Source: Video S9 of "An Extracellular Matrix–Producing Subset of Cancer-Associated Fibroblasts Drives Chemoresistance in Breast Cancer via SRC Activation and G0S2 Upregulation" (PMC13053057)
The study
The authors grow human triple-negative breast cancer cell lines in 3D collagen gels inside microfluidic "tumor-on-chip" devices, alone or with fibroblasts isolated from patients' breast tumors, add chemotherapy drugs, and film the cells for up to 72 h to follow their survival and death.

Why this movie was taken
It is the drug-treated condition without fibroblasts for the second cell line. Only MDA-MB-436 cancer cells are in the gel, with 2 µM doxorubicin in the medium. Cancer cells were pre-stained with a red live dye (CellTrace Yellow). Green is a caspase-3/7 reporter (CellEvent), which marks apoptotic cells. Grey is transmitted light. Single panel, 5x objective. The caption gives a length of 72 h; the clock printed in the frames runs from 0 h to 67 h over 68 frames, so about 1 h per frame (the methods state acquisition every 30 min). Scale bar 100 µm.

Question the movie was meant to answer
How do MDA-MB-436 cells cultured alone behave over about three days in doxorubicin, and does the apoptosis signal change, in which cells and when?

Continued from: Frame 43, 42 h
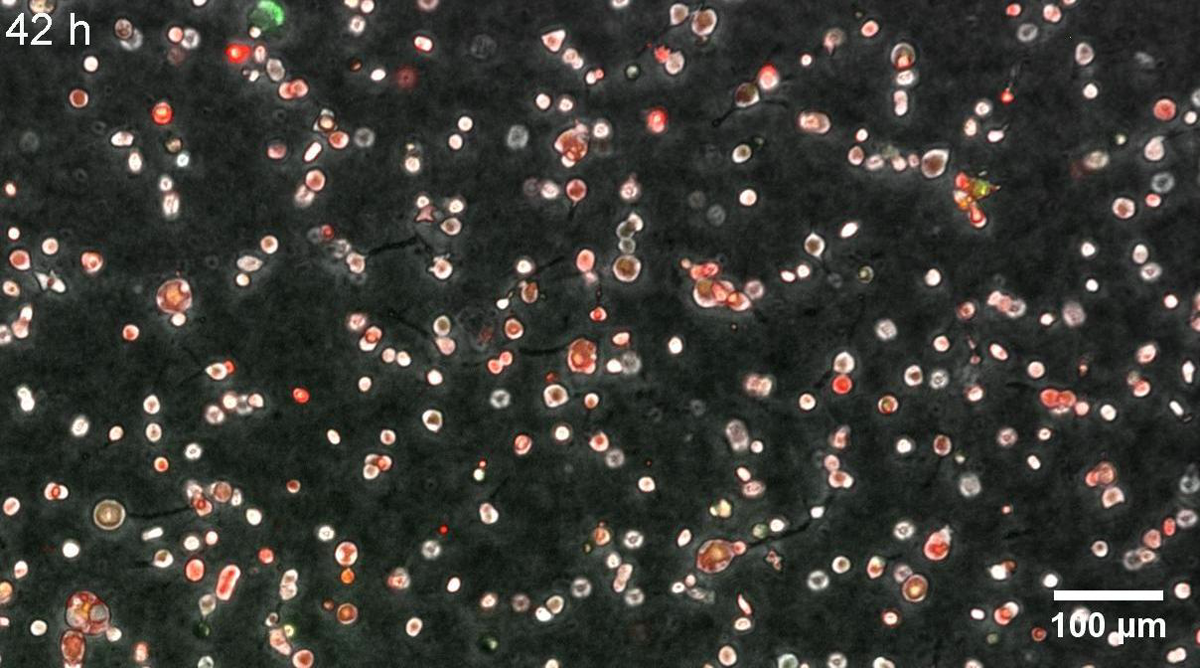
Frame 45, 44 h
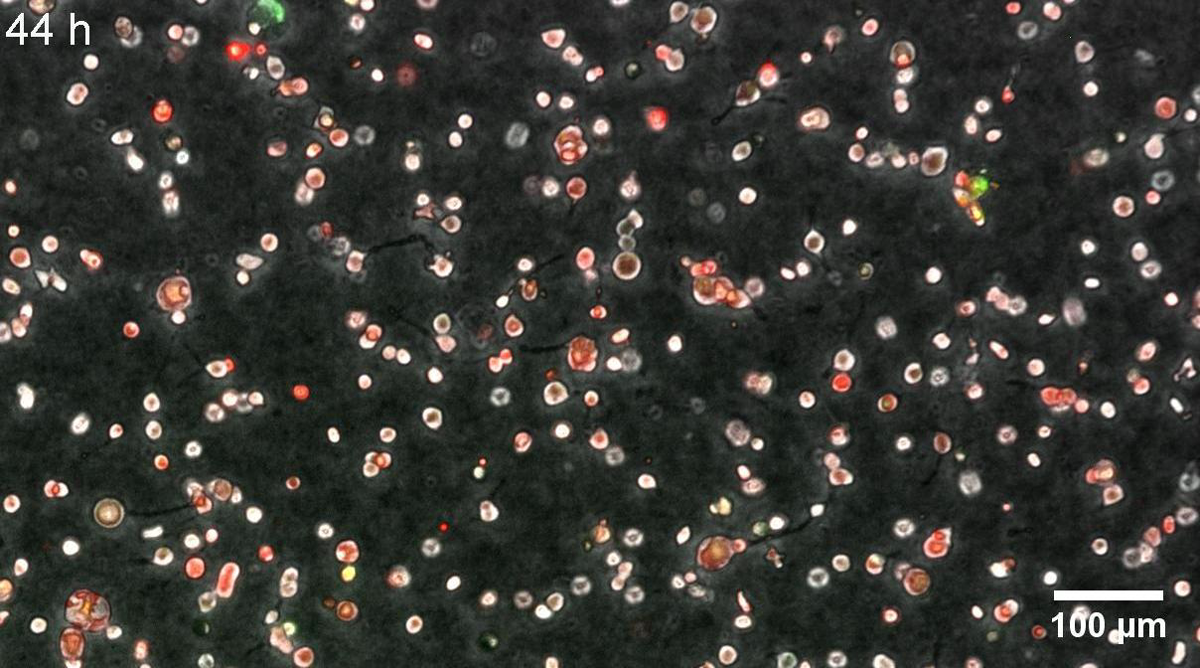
MDA-MB-436 apoptosis now involves more than one cell in the upper-right cluster. The large cell that collapsed at 41 h becomes strongly caspase-3/7-positive by 44 h. The CellTrace-bright body just below it shifts to a mixed reporter signal over 43–44 h. This weakens my 42 h point that death had not spread there, but it does not prove contact killing: the two may share the same drug damage, or reporter-positive debris may overlap the lower body.

Both small lower-left cells have also committed. In one, CellTrace-dominated signal gives way to strong reporter by 43–44 h while it stays compact, which makes true caspase activation more likely than doxorubicin fluorescence; cleaved dye is probably still accumulating on its DNA. The other keeps its moderate reporter. At 44 h two small cells toward the upper left lose their refractile shape and begin to show mixed signal.

The giant cell at the upper edge keeps only a residual reporter patch. The tapered cell retains its body, and most others look intact, so two days of drug have still not triggered synchronous death.

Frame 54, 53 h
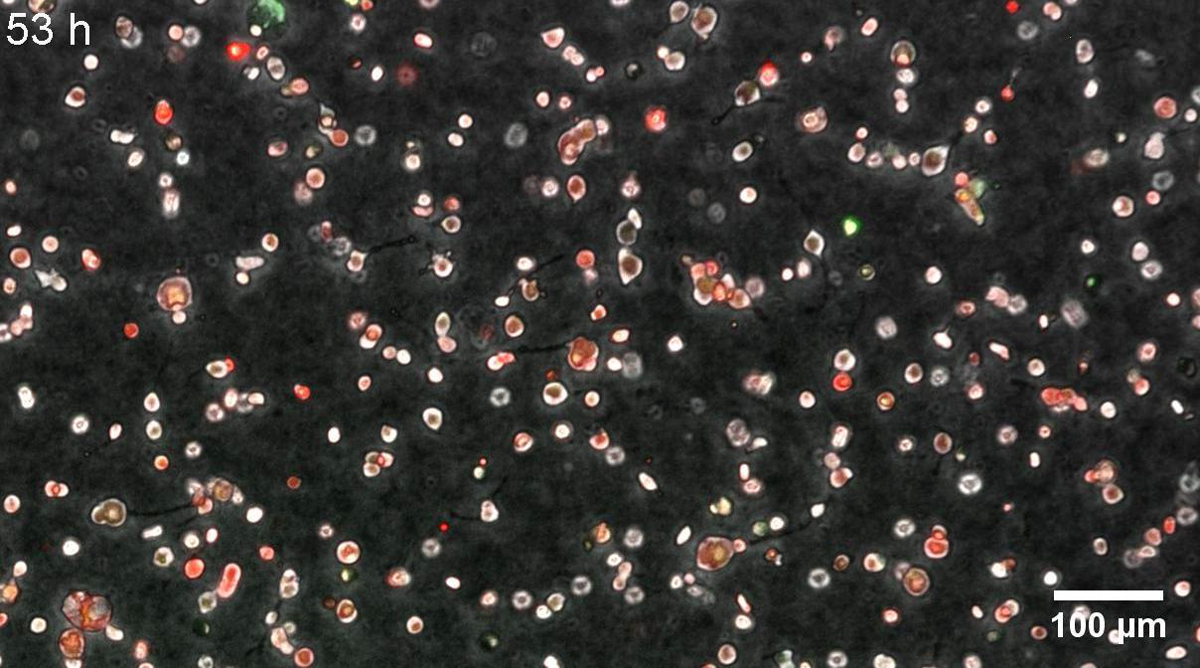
MDA-MB-436 cells keep dying individually through 53 h, at a somewhat higher rate than on the first day. The two upper-left cells that lost shape at 44 h complete the sequence at once: one flares for a single hour at 45 h, the other peaks at 46 h and dims by 47 h. A small cell in the right half shrinks at 45 h, gains mixed signal by 46–47 h, and is strongly positive and still compact from 48 h. A pale cell near the right edge is much slower: it turns dull and irregular over 46–47 h but shows caspase-3/7 signal only at 53 h. Slow activation, or late dye binding in an already dying cell, could explain that delay.

Earlier deaths run down: the small lower-left cell loses more than half its signal at 45 h but keeps a weak remnant, and the lower body of the upper-right cluster stays bright to 49 h, then fades. The giant upper-edge cell still holds diffuse reporter 14 h after its peak, so signal duration also differs between cells.

Several large cells survive and reshape. The compartmented one above the centre elongates from about 45 h. The two pale bodies formed at 20–22 h join within an hour, at 47 h, into one smooth elongated cell, which suggests that their division was never completed. The round cell below it becomes teardrop-shaped. These cells evidently tolerate the drug so far, with cytoskeletons still working.

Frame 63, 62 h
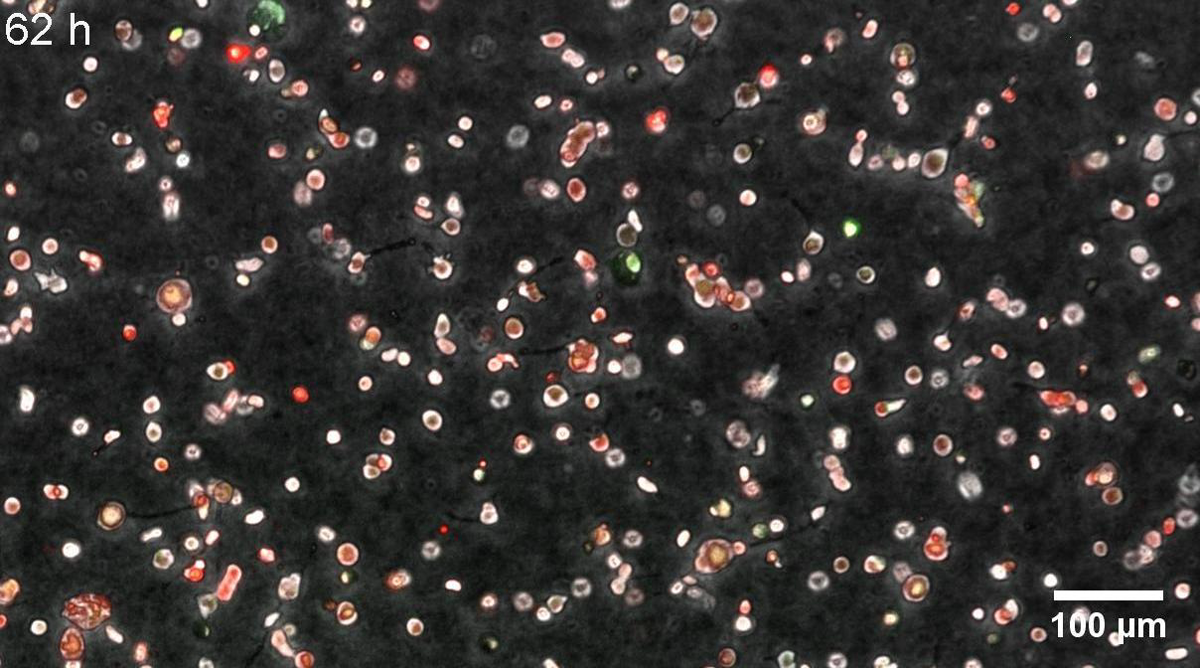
One of the large MDA-MB-436 cells that I read as drug-tolerant at 53 h has now died, and quickly. The teardrop cell in the centre is intact at 54 h, with no clear reporter. At 55 h it shrinks into a lobed body with a compact, mixed-signal spot, and at 56 h it is swollen and intensely caspase-3/7-positive throughout. The diffuse signal then drains away, and from 59 h the compact spot stands out, probably dye on condensed DNA. Shrinkage, swelling and loss of contents fit apoptosis passing into secondary necrosis; in other cells caspase-3 drives this by cleaving the pore-forming protein DFNA5/GSDME (PMC5216131). The rejoined pale cell touching it stays intact and free of strong reporter, so contact did not spread the death, and survival for two days did not predict lasting tolerance.

Smaller deaths continue singly. A cell right of centre shrinks at 55 h and is positive from 56 h, then small and weakly labelled. One near the right edge is bright at 60 h and weaker by 62 h. A cell toward the upper left loses its refractile rim at 59 h and becomes strongly positive by 61–62 h, and a cell left of centre brightens at 60 h beside a CellTrace-bright neighbour. The giant lower-left cell's compartments break into many small ones and its shape turns ragged without clear activation, so its death is uncertain. The tapered cell and most others persist; there is still no wave.

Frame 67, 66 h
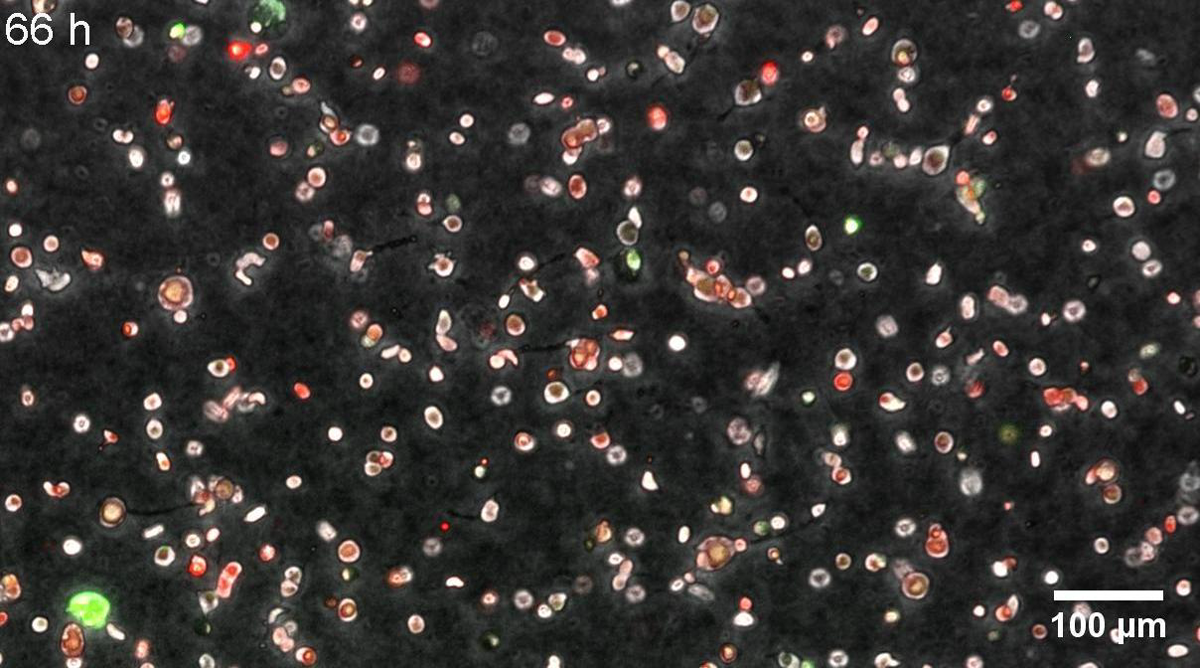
The giant MDA-MB-436 cell at the lower left, whose death I left uncertain at 62 h, now proves apoptotic: its ragged shape came before strong caspase-3/7 activity. The cell is ragged, with only weak mixed signal, at 63 h, contracts into a strongly mixed body at 64 h, and becomes reporter-dominated by 65 h. By 66 h it is intensely positive, swollen and smooth-edged, with little visible CellTrace. Rapid contraction followed by swelling repeats the central cell's course and suggests apoptosis passing into secondary necrosis as the membrane fails, with labelled proteins perhaps leaking out. Its exceptional brightness may reflect a large DNA content, as expected if earlier divisions had failed, though ploidy is not measured.

Elsewhere death remains sparse. A cell left of the upper centre goes from elongated and refractile at 63 h to a dim reporter-positive ghost at 64 h, and has nearly faded by 66 h. A blurred cell toward the right edge loses its rim at 63 h and shifts from weak CellTrace to weak reporter by 66 h. The upper-left cell that activated at 61 h stays bright, and the central dead cell keeps its compact spot.

An elongated cell left of the centre arches while the small cell beside it lengthens, so motility persists, and the tapered cell and most others remain intact. Nearly three days of doxorubicin alone therefore still produces scattered, late deaths rather than a wave.

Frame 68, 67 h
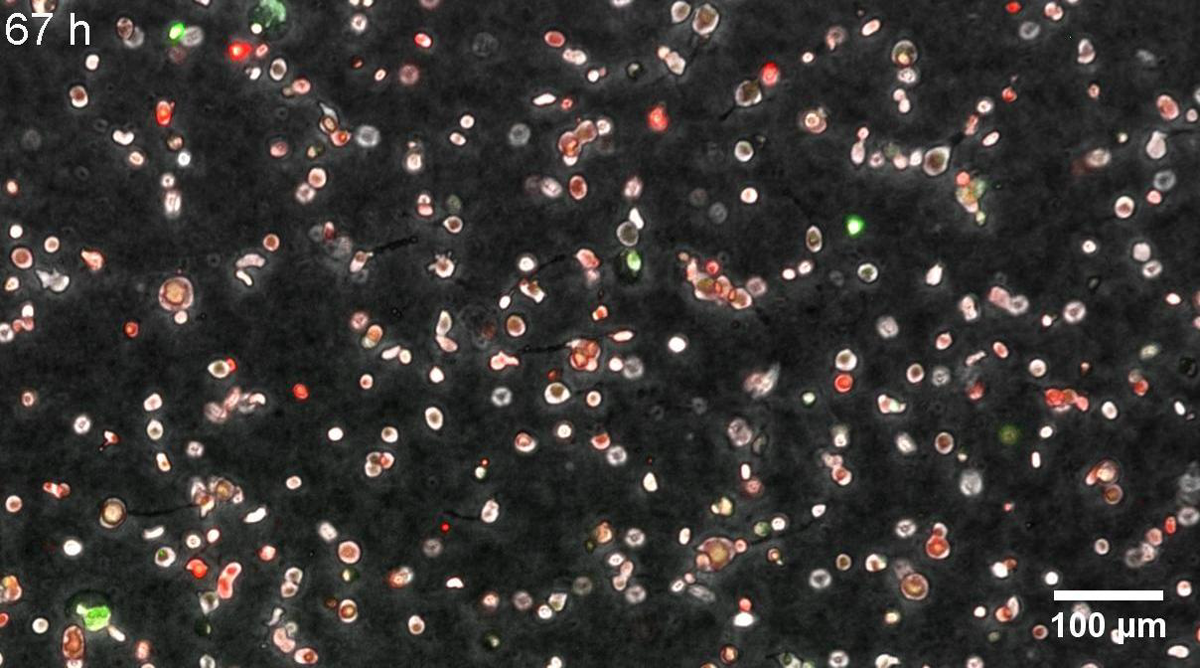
The giant MDA-MB-436 cell at the lower left breaks down within an hour of its peak. The swollen, brightly labelled body of 66 h is now a dim rounded ghost with intense caspase-3/7 reporter confined to a contracted mass at one side. This repeats the central cell's course and supports secondary necrosis: the membrane has probably failed, letting soluble contents escape while dye stays bound to condensed DNA. Going from contraction to ghost took only about three hours, after several hours of ragged shape without strong reporter.

The upper-left cell that activated at 61 h is still compact and at its brightest, so some dying cells hold their signal for at least six hours while the giant loses most of its body in one. A small lower-left cell that has carried a faint, shifting spot for many hours shows it more strongly, but its outline is intact, so this is not clearly apoptosis. The arched cell left of the centre begins to straighten, and the tapered cell keeps its body.

Over 67 h in doxorubicin alone, then, individual cells of all sizes activate caspases at widely scattered times, while most stay intact and free of strong reporter. Arrest or damage tolerance may hold the survivors, but this movie alone cannot say how many deaths the drug caused.

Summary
MDA-MB-436 cells alone in collagen met doxorubicin, which is known to trap topoisomerase II on broken DNA. Damage that crosses a cell's apoptotic threshold activates caspase-3/7, which CellEvent reports. At 0 h most cells held CellTrace and smooth outlines, with only a few weak positives. Through 24 h small cells died singly, usually shrinking an hour or so before reporter appeared, and their signals often faded within hours. Large cells joined later: one at the upper edge shrank at 28–30 h and peaked at 39 h, one in the upper-right cluster collapsed at 41 h, the central teardrop cell collapsed at 55 h and the giant lower-left cell at 64 h. The last two swelled, then faded to ghosts with compact reporter, probably secondary necrosis. A pale round cell split into two bodies at 20–22 h and became one again at 47 h without dying. At 67 h most cells remained intact.

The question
The movie answers this partly. Most MDA-MB-436 cells stay in place and look intact for 67 h. Apoptosis rises modestly: among roughly 220 cells or clumps, about 1–4 bright signals are visible at any time in the first day, 5–10 at 28–40 h and 10–17 after 42 h. Some of these are lasting remnants, and transient signals mean that snapshots still miss deaths. Dying cells are small throughout and very large mainly after 39 h, with no synchronous wave. In the companion untreated culture of the same line, only 0–3 bright signals are visible at any time over 72 h, which suggests that doxorubicin causes many of the deaths here. That is one field per condition with possibly different display settings, so it is not a measured kill rate, and this movie cannot show protection by fibroblasts.

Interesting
First, several very large cells die late, after long intact, shrunken or ragged phases, and one pale cell divides incompletely and rejoins. Failed division may have made such cells polyploid, as doxorubicin does through mitotic slippage in p53-mutant MDA-MB-231 cells (PMC7215480), delaying but not preventing death. Late death and rejoining are clear in a few cells; polyploidy is a guess. A nuclear label and DNA-content measurement, with tracking by cell size, would test it.

Second, mean CellTrace over the cells falls by about 40% here but by about 80% in the untreated culture, where cells also grow more processes. Less dilution by division would fit arrest under the drug, but no clear rise in cell number is seen in either field, so bleaching, dye loss and display settings also matter. Many survivors meanwhile gain a weak, diffuse interior signal, rising mainly after about 24 h and forming a rounded centre in the tapered cell. It may be nuclear doxorubicin or low caspase activity; its absence from the untreated and drug-treated co-culture movies does not decide, because weak signal may be clipped there. EdU, γH2AX, spectral imaging and drug washout would separate these.

Third, the time from collapse to reporter is usually about one to two hours, but is under an hour in one large cell, about six to seven hours in a cell near the right edge, and about ten hours from shrinkage to full signal in the giant upper-edge cell. Caspase kinetics may differ, or some deaths may begin without caspases. A caspase inhibitor with a membrane-impermeant DNA dye would test it.

